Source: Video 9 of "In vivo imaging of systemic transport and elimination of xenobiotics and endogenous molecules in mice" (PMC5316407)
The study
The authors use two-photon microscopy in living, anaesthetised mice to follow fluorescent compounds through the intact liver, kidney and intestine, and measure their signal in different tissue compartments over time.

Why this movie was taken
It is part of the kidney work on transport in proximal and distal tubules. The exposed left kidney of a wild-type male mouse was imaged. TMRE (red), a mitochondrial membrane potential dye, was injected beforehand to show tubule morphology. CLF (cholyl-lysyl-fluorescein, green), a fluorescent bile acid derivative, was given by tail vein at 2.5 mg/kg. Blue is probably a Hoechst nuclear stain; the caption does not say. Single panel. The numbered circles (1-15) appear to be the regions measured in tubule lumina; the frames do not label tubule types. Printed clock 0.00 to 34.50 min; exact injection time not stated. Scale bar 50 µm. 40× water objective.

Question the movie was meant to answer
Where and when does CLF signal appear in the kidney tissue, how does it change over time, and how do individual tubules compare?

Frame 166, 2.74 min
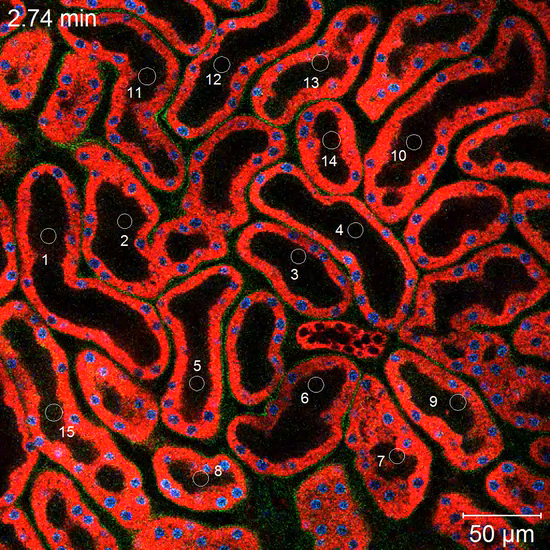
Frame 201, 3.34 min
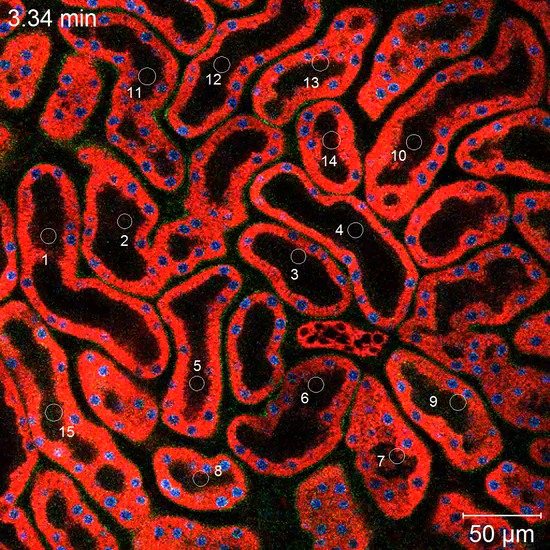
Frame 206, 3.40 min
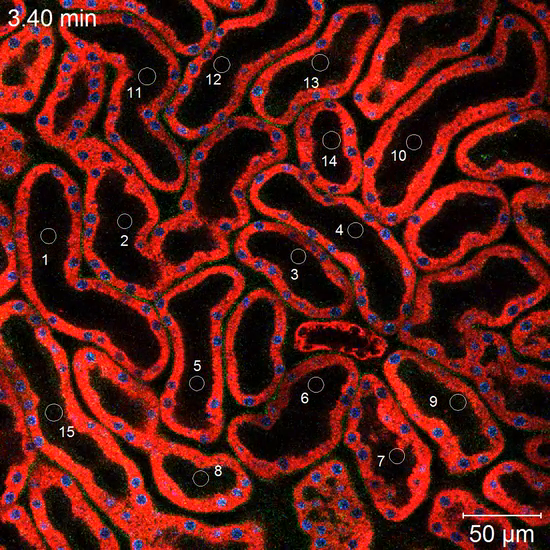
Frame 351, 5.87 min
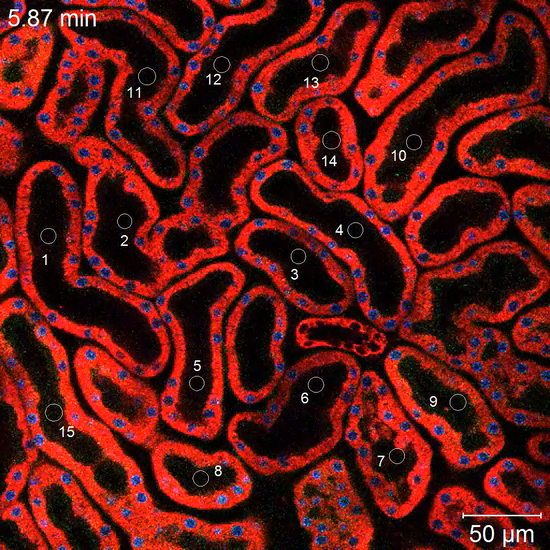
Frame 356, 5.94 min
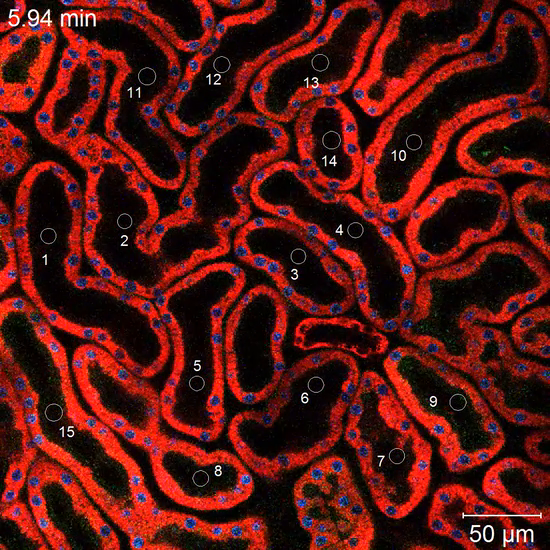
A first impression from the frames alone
Retained CLF passes from tubule to tubule over about 20 min, with later peaks also broader, like slow elution along a column. Seen: after plasma has nearly emptied, apical CLF peaks in turn in 8 (about 2 min), 15 (3-5), 9 (5-10), 10 and the irregular tubule (13-20) and 7 (20-25). The later ones rise and fall more slowly. Established: fluid crosses a proximal tubule in about a minute or less, so this is not one pulse of free filtrate. Inference: CLF may bind the brush border, detach and bind again downstream, a chromatography-like delay that would both postpone and broaden each peak. Uptake followed by re-release, or segments with different uptake and loss rates and no transfer between them, could look similar. The signals are faint and sit on native fluorescence, and the numbered tubules are not known to belong to one nephron.

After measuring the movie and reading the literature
A bile-acid dye creeps slowly along kidney tubules
After a fluorescent bile acid has largely left the blood, a faint signal at the inner surface of 9 kidney tubules peaks in one after another over about 20 minutes, and in a second mouse the brightening moves gradually along each of four single tubules that were measured, though why it is so slow is untested.

First, what is missing: no 3D tracing, no co-injected inert tracer, no transporter block, no vehicle control and no test of dye identity. The cause is therefore untested.

The kidney filters CLF within half a minute, and fluid should cross a proximal tubule in about a minute (established knowledge). Yet in this film some apical edges brighten long after the blood has cleared. I asked whether that is real, and whether dye is travelling.

It is real. After registration, many tubules show only a first-pass pulse and decay, while nine of 24 rise in turn: 15, then TL, 9, R2 and LL, then 10 and the irregular tubule near 18 min, then R and 7 at 22-27 min. Their excess is several times that in nine controls. Red in the same bands is nearly flat, and neighbours 7 and 9 run oppositely. Later peaks are broader (rho 0.76-0.93), but some are cut off by the film's end, and width alone identifies no mechanism. The order of the earliest tubules depends on band and correction; tubule 8 cannot be ranked, because a focus event falls on its peak.

Travel must be tested inside single tubules. In Video 9 the result is mixed: a clear axial gradient in 3 of 9 tubules (10, 7, LL), ambiguous in 3, absent in 3. In Video 7, another mouse, onset is graded along 4 of 4 late-brightening tubules, over 100-158 µm, and remains so after subtracting the flanks or dividing by red. In one of the four the peak also shifts, 1.8 to about 6.5 min, and the early end fades first; the film ends too soon for the others. Against this, luminal red rises in the same order, perhaps as bleed-through. In the dextran film, 10 of 13 sampled lumens peak by 1.1 min and decay.

Some late tubules also lack the first-pass pulse, as if CLF had been held upstream, though a stalled nephron would look alike. I favour slow apical transfer, at about 60%. Surface binding and uptake with re-release are not separated, because the apical cell band rises too. Surface binding of another fluorescent bile acid is reported, and a delayed second wave is known for protein fragments.

The paper describes brush-border retention but plots lumen circles, and labels 7, 8, 9, 10, 13 and 15 distal from a peak near 3.3 min that coincides with a red rise. They may instead be later proximal segments (inference). I did not find the moving front in print, within a limited search.

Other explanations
1. Upstream uptake into apical endosomes or cytoplasm, then release and recapture of CLF or a fragment. About 25%. For: the apical cell band rises with the brush border; PMC9522658 shows such a wave for proteins. Against: Video 7 onsets spread over 1-5 min, faster than the about 10 min lysosomal delay there; re-release without degradation stays open.

2. Unlinked segments with different uptake and loss, no transfer. About 20-25%. For: numbered tubules are not traced to one nephron, and 6 of 9 lack a clear axial gradient. Against: graded onset along 4 of 4 single tubules in Video 7. A transporter gradient along the tubule could imitate it.

3. Stalled or slow fluid in particular nephrons. About 10%. For: late tubules lack the first pass, which stalled nephrons would also do; R's mid-lumen rises a little. Against: the lumen core stays dimmer than the edge in 10, irr, R and 15.

4. Late tubules are distal, as the paper says. About 10%. For: luminal-edge bile-acid signal is reported in distal tubules. Against: no bright concentrated lumen like the dextran distal tubules.

5. Drift, focus, bleaching or native fluorescence. Under 5% for the late peaks; it does spoil the 2.7-3.4 min peak.

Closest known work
Nearest: PMC9522658 (opened, passages). Filtered proteins are taken up in S1, degraded, and fragments recaptured in S2 as a delayed second wave after plasma clearance. Same: delayed downstream signal by transfer. Left as new: a non-protein bile-acid analogue, a graded onset along single tubules, and staggered broadening peaks across tubules.

PMC11579514 (opened): NBD-taurocholate enriched extracellularly at the luminal border, persisting under ASBT inhibition and read as surface binding; states CLF is a substrate of OATPs and MRP2, not ASBT. No staggered travel in the passages read.

PMC5316407 (source, opened): brush-border retention and one delayed 'distal' trace.

PMC5341010: title and opening only; a commentary.

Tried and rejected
Fixed-position measurement: rejected for drift and the 2.7-3.4 min event. Two lumen segmentations failed in several tubules and were replaced. First centrelines in Video 7 crossed capillaries or missed the tubule; redrawn, then all four repeated with flank and red controls. The hook, which looked simultaneous in a check, shows a graded half-rise once re-traced. The four Video 7 tubules were picked because they brighten late, so 4 of 4 is not a random sample. Width scaling as proof of chromatography: rejected. Literature: seven open-access searches (38 list eight in all); older micropuncture work is not covered.

